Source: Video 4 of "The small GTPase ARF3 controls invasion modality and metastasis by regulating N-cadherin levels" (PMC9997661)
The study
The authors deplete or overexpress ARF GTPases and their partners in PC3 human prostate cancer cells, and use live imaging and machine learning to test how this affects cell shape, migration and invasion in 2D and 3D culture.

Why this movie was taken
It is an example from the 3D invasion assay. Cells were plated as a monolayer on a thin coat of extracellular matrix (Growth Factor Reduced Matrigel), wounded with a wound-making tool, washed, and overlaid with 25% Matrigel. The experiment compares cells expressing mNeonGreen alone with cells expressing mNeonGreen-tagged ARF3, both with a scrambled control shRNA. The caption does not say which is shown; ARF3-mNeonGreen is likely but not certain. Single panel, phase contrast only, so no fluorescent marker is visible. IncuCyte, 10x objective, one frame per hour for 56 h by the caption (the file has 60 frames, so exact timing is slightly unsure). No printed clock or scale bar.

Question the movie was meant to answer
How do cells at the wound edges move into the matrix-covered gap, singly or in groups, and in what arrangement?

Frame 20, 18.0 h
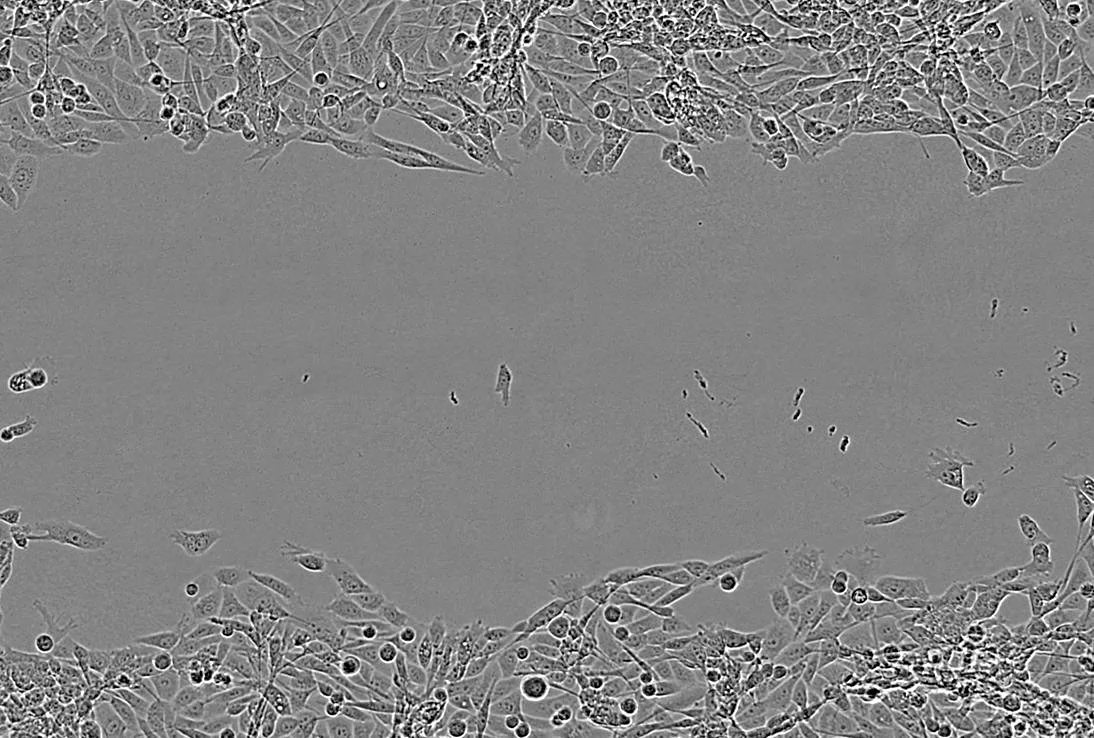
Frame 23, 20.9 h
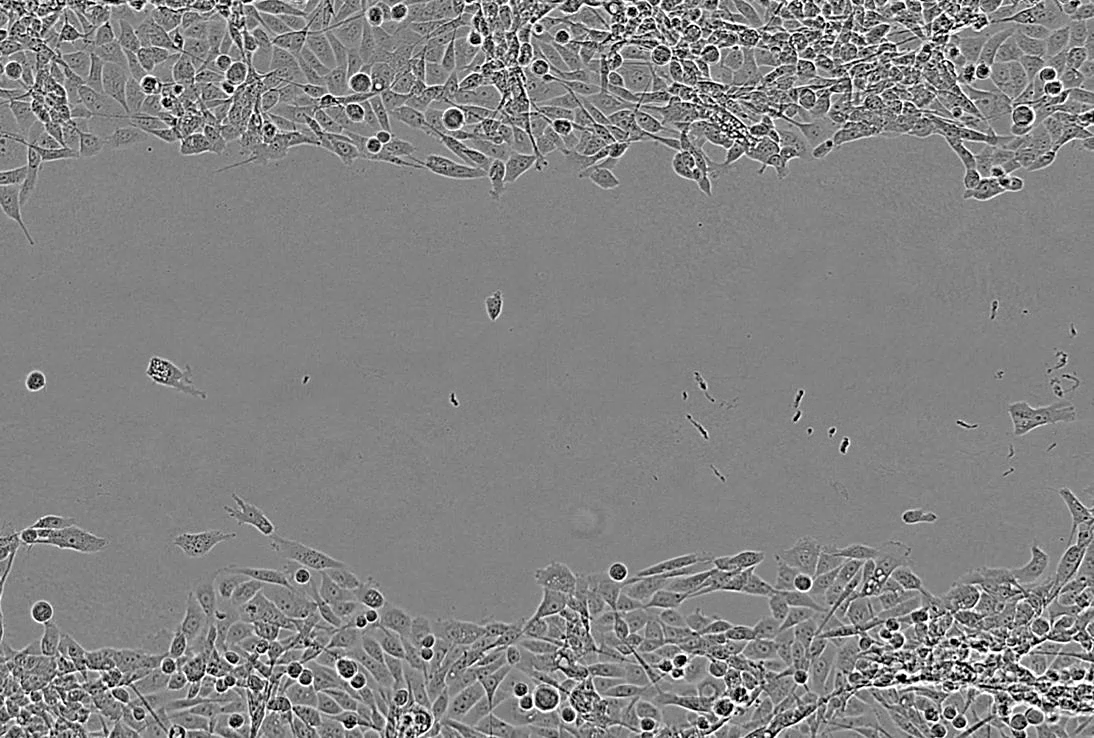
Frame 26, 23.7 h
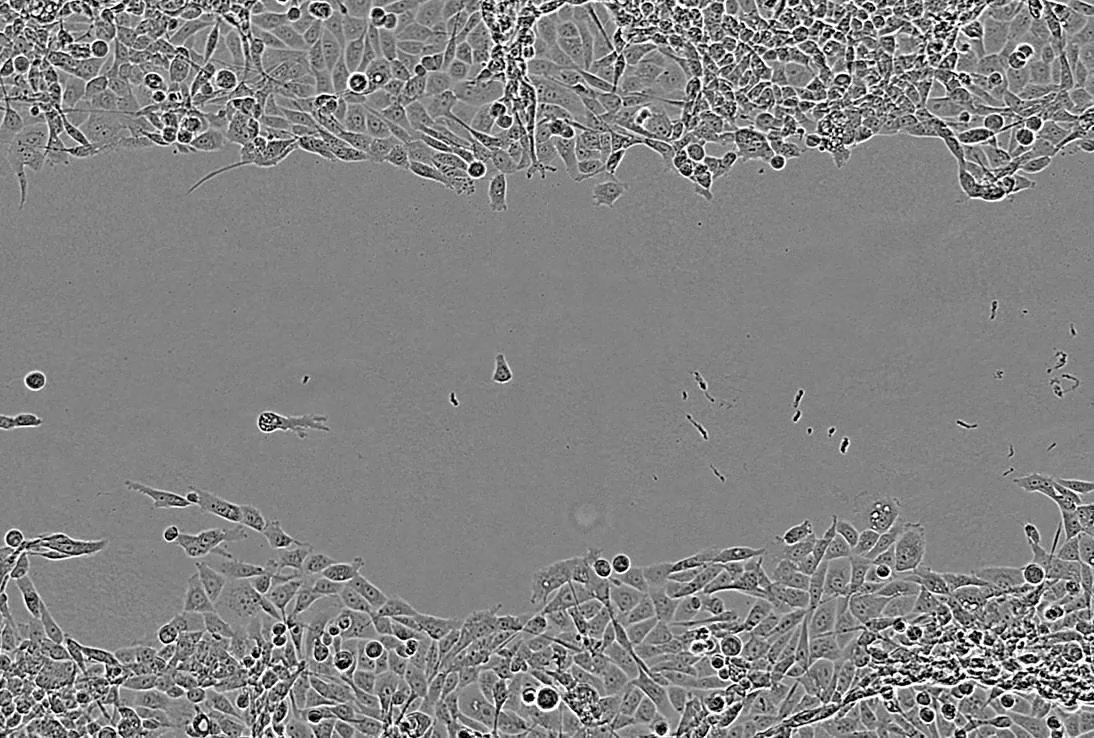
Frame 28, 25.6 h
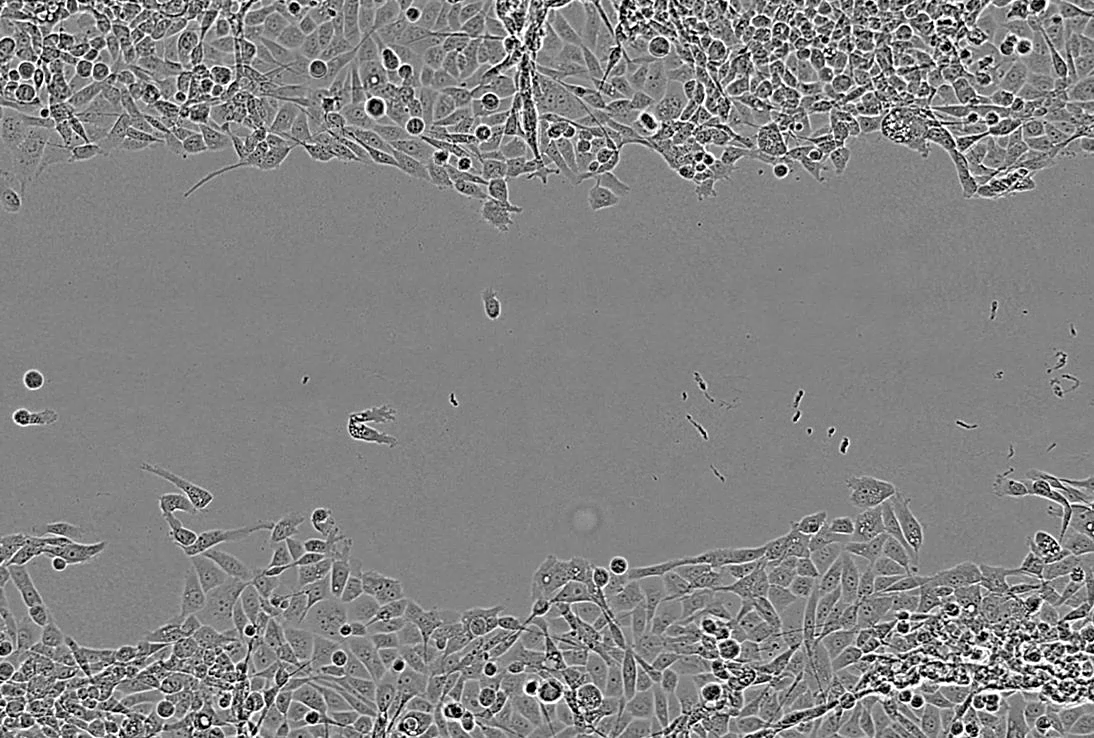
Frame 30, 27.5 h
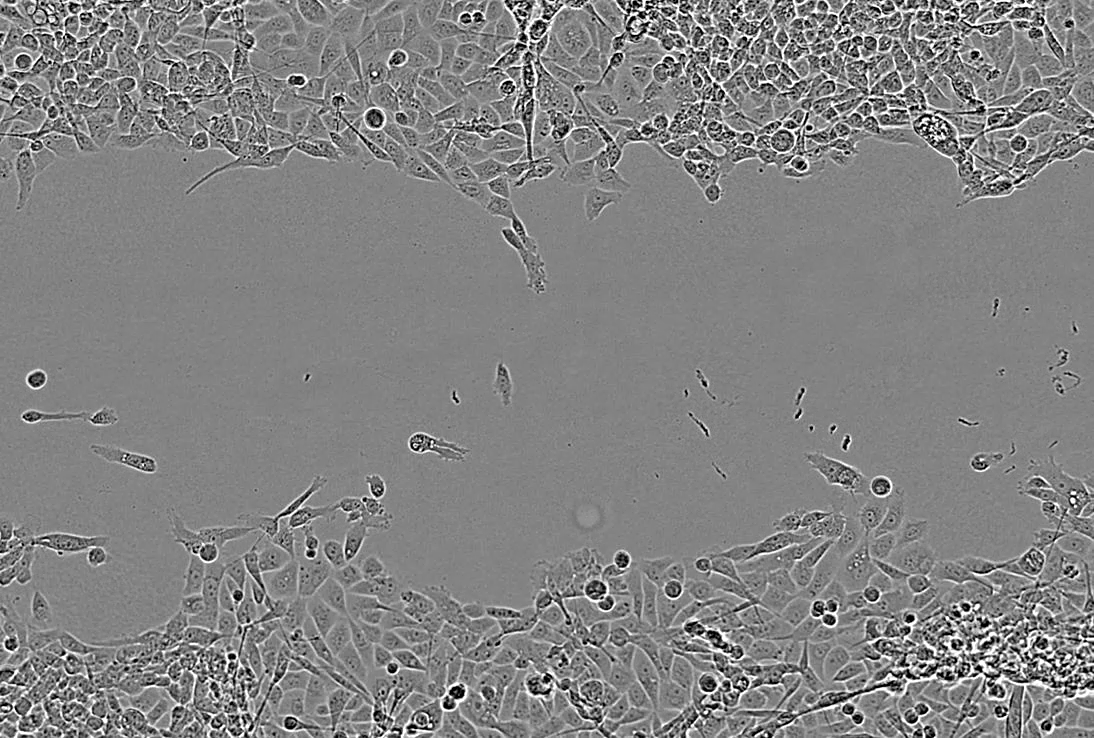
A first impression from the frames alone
The upper chain emerges where a condensed cord inside the sheet meets the edge. A dark, narrow cord runs through the upper sheet almost perpendicular to its front. It is visible before the chain forms, reaches near the border by about 23.7-25.6 h, and the ruffled leader and its followers then leave from beside its end. The cord persists while the chain repeatedly refills, then shortens to a compact body by about 42-45 h. The notes describe the chain but not this structure. A bundle of stretched cells or contracted matrix could pre-pattern the invasion site by aligning cells and supplying tension; this is inference. Coincidence or a shared cause, such as local density, is possible.

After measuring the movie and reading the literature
A cell cord beside an invading chain's base
In one wounded sheet of prostate cancer cells on Matrigel, a pile of cells narrows into a dark cord whose tip reaches the wound edge one to two cell widths from where the sheet's only long chain of cells later leaves, but the chain's first cells come from flat neighbours and the site stays active after the cord collapses, so a causal link is untested.

What cannot be tested comes first. Whether the cord caused the chain needs replicate wells, a cut or blocked cord, force or matrix imaging and a lineage marker; this is one phase-contrast movie with one cord and one long-chain site.

What is seen. A pile of rounded cells lies behind the upper edge at x about 460-530. By about 24 h it has thinned into a dark cord nearly perpendicular to the front. It is a true structure: line contrast at or above the 98.8th percentile of columns in the frames scored from 22 to 40, and in one setting the only persistent line in the upper sheet. A claw-like tip reaches the edge at 20-22 h and stalls.

The chain does not come out of the cord. Its first cells are flat edge cells at frames 22-26 and others moving along the edge from the left. It starts 25-40 px left of the tip and runs to y=324 by frame 31 while the tip stays at y about 165-180. Later refills start nearer the tip. Between frames 44 and 46-48 the cord collapses to a compact body, yet the same stretch of edge still protrudes to frame 58.

What it means. In favour of the reader's idea: the cord is near, its tip arrives first, it is the sheet's strongest persistent line, and some shift tests in the upper sheet at frames 22-26 are nominally positive. Against it: 40 settings were tried without correction, and other upper frames and the lower sheet gave no positive peak test. With deep windows, 2 of 12 persistent cord-like tracks lie by a large outgrowth and 2 of 3 outgrowths lie by a track, which chance could give. These counts vary with settings. A leader-like protrusion at the same place at frames 6-13, before the pile narrowed, points to a shared cause such as uneven piling. Persistence after collapse shows that upkeep does not need an intact cord; it says nothing about initiation. Video 5 cannot test the link, because too little sheet is in view.

Context. The source's invasion figures mark chains and sheets, not cords. The nearest known result is spheroid compaction preceding protrusion in 9 of 9 cases; condensation and retraction on Matrigel and tension behind future leaders are also known. I read this as one local example of known condensation beside a chain site, most likely through a shared cause.

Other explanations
1. Coincidence, about 22%. FOR: across both sheets, with deep windows (upper y=30-110, lower y=640-720) and cut-off 12, there are 12 persistent cord-like tracks; by my count 2 of 12 lie within 30 px of one of 3 large outgrowth sites, and 2 of 3 sites (upper x about 500; lower x about 1020) have a track nearby. The third (lower x about 780-840) has none at that setting. Six +/-30 px windows cover roughly a third of a sheet, so 2 of 3 is not distinguishable from chance. AGAINST: in the upper window y=60-140 only one persistent track remains at cut-off 16, where chance is about 6% (60/974 px); counts depend on settings (1 to 12 upper tracks) and were chosen after seeing the movie.
2. The cord pre-patterns initiation by tension or alignment, about 20%. FOR: nearness, order, and upper-sheet shift tests at frame 22 (lag 0, p=0.02; lag 4, 4 of 4 protrusions near a cord peak, p<0.005 as rounded) and frame 26 (lag 0, 4 of 4, p<0.005; lag 10, 4 of 4, p=0.04). Profile correlations were also nominally positive in the upper sheet (frame 22 lags 10, 20; frame 26 lags 4, 10; p=0.02-0.04) and in 9 lower-sheet settings (p<=0.03), mostly at lag 0. AGAINST: 40 sheet-time settings, uncorrected; no peak test at upper frames 14, 18, 28 (p>=0.11) or in the lower sheet (p>=0.30) was positive.
3. Cord cells feed the chain, about 2%: the large spindle cell stays and retracts.
4. Optical or drift artefact, under 1%.

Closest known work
PMC13768457 (passages read), nearest: in MDA-MB-231 spheroids in basement membrane extract, peripheral aggregates (9/29) compacted before protrusions in 9/9, and compacted regions then formed protrusions. Same: local compaction precedes invasion at a site. Differs: spheroid, other cell line, protrusion from the compacted region itself.
PMC6834294 (passages read): cells on Matrigel, including carcinoma lines, condense into narrow clusters that break and retract. Same: condensation and retraction. Differs: subconfluent assay, no wound, sprouting said to be absent.
PMC6110746 (passages read): traction and tension rise 2-6 cell layers behind future leaders. Same: a prefigured site. Differs: MDCK/HaCaT, measured force, no cord.
PMC3554680 (passages read): PC3 invade Matrigel as N-cadherin-dependent clusters; no wound or cord.
PMC9997661 (source): chains and sheets only.
LEFT AS NEW: one instance of a cord in a wounded PC3 sheet ending beside, not in, a chain, and collapsing while the site stays active.

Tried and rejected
Ridge detector: missed most of the focal cord. Cord score following the front: unstable. Band contrast against later advance, Spearman 0.48, nominal p=0.003, a result in favour of a link: set aside because columns are not independent and density is mixed in. Shift test: positive control detected (r=0.53, p=0); real results mixed. I earlier cited the frame-20 peak at x=170 (score 30.0) as a cord without a chain; at cut-off 12 it does not persist for 8 frames, so I withdraw it. Better examples of persistent tracks without a long chain are upper x about 250, 610 and 345-371, though x about 610 has a small protrusion. Video 5 cord test: uninformative. Scripts at checks failed and were rerun. Searches at checks found no report of a cord marking a chain site.

